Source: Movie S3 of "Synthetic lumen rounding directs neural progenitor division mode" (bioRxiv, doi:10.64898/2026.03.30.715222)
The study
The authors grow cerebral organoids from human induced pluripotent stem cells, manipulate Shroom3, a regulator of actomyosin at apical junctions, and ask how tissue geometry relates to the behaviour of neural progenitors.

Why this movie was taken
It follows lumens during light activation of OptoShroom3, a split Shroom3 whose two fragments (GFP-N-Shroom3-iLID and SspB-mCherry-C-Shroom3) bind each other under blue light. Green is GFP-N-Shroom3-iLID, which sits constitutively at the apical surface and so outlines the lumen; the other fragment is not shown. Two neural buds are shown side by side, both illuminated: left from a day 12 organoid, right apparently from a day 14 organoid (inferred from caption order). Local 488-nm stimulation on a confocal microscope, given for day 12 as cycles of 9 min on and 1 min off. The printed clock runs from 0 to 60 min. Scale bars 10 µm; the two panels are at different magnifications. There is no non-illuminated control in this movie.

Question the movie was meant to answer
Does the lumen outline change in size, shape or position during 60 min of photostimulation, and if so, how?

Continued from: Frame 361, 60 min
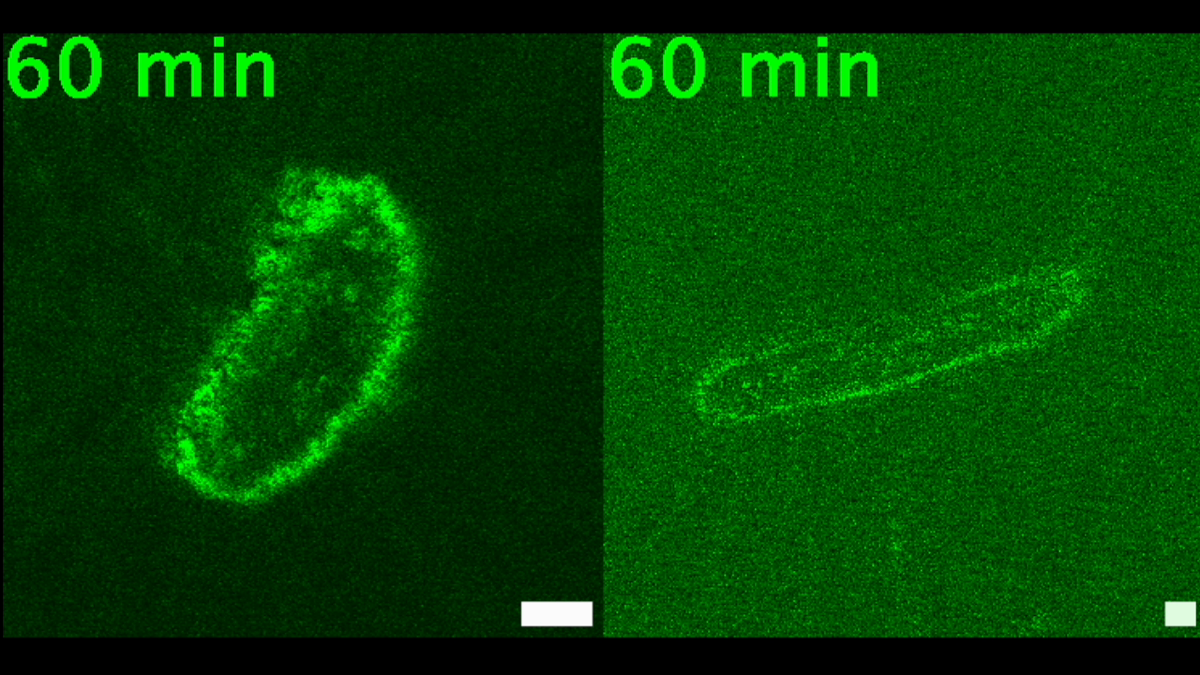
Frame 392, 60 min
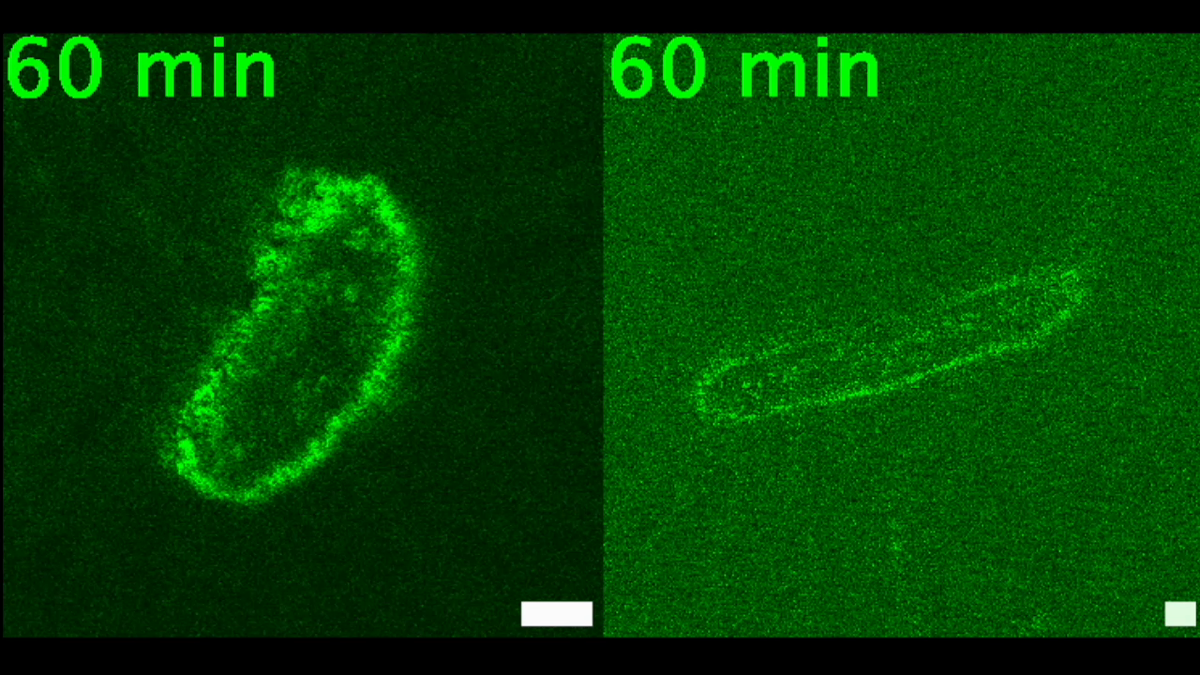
Neither neuroepithelium has moved beyond its 60 min state: the clock has not advanced and the GFP-N-Shroom3-iLID outlines repeat down to their speckle, so this is the final image held on screen. The match says nothing about whether the progenitors are still under tension, or whether the lumens would re-open once the light stops, since no dark recovery period is shown.

Over the hour, both linings stay closed and apical. The day 12 lumen loses about 13% of its length, most of it in the first 10 min and the rest slowly, while its waist fills out and its sectioned area ends where it began. The day 14 lumen shortens by about 6% and later narrows as well, so its section ends roughly a fifth smaller. Apical tension that rounds one cavity around trapped fluid and squeezes another is a possible reading, but it remains a guess, because one optical section measures neither volume nor force and cannot exclude a shift in plane. An unlit bud imaged in three dimensions, then a lit one returned to darkness, would test whether Shroom3 recruitment drives these changes.

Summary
Neural progenitors line each lumen with their apical ends, held together by junctions and a contractile actomyosin belt. GFP-N-Shroom3-iLID waits at this surface; blue light should recruit the C-terminal half, which engages Rho kinase, activates myosin II and narrows the apices. Recruitment and apical area are not measured here.

Between 0 and 10 min, the day 12 lumen shortened by nearly a tenth, from about 59 to 54 µm, as both ends drew in and its waist filled out. Shortening then slowed, reaching about 51 µm by 50 min (13% in all). Apart from a passing dent at 50 min its sectioned area stayed within about 4% of the start, so an elongated, waisted cavity became a rounder one. The day 14 lumen, about 142 µm long, shortened by about 4% by 10 min and about 6% by 60 min. From 40 min it also narrowed, from about 24 to 20 µm, as its smooth wall moved inward, while the bud drifted along its axis. Both linings stayed apical and neither lumen collapsed. Apical tension working against luminal fluid and surrounding tissue could explain the fast-then-slow course, but movement through the optical section contributes too.

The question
Partly answered. The day 12 outline becomes shorter and rounder at nearly constant sectioned area: compare 0 with 10 min for most of the change and 20 with 60 min for the slower remainder. Its ends draw inward, so sideways drift alone cannot explain it. The day 14 lumen stays slender but becomes shorter and, from 40 min, narrower, with a section roughly a fifth smaller at the end; it also shifts by several micrometres. In mouse optic vesicles, about an hour of OptoShroom3 stimulation shortened the longest lumen diameter by about 9%, compared there with unlit samples (PMC9474505), so size and direction here are plausible for apical constriction. Cause remains unresolved: this movie has no unlit control, pre-light baseline or dark recovery, and one section cannot exclude tilt or measure volume.

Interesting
1. The day 12 patchy wall resolves into small rings and mesh at 50 and 60 min. This is probably a sloping apical sheet whose junctions are seen face-on (fairly confident). Three-dimensional imaging with a ZO-1 junction marker would test this and measure individual apical areas.

2. A GFP-N-Shroom3-iLID spot inside the day 12 lumen is bright at 50 min and dimmer at 60 min. It could be an apical protrusion, shed membrane or part of the facing surface (low confidence). Fast volumetric imaging with membrane, prominin-1 and cilium markers would distinguish these, and unlit buds would show whether light matters.

3. Faint lines fan out from the day 14 lumen into the surrounding tissue, clearest at 10, 20 and 50 min. They run the way progenitors do: in Movie S4, which follows a bud from this movie with a tubulin dye, microtubules radiate from a matching lumen through the same region. They are therefore probably the sides of individual brighter progenitors passing through focus (fairly confident), not another lumen. A sparse membrane label would confirm this and show whether those cells lengthen as their apices narrow.

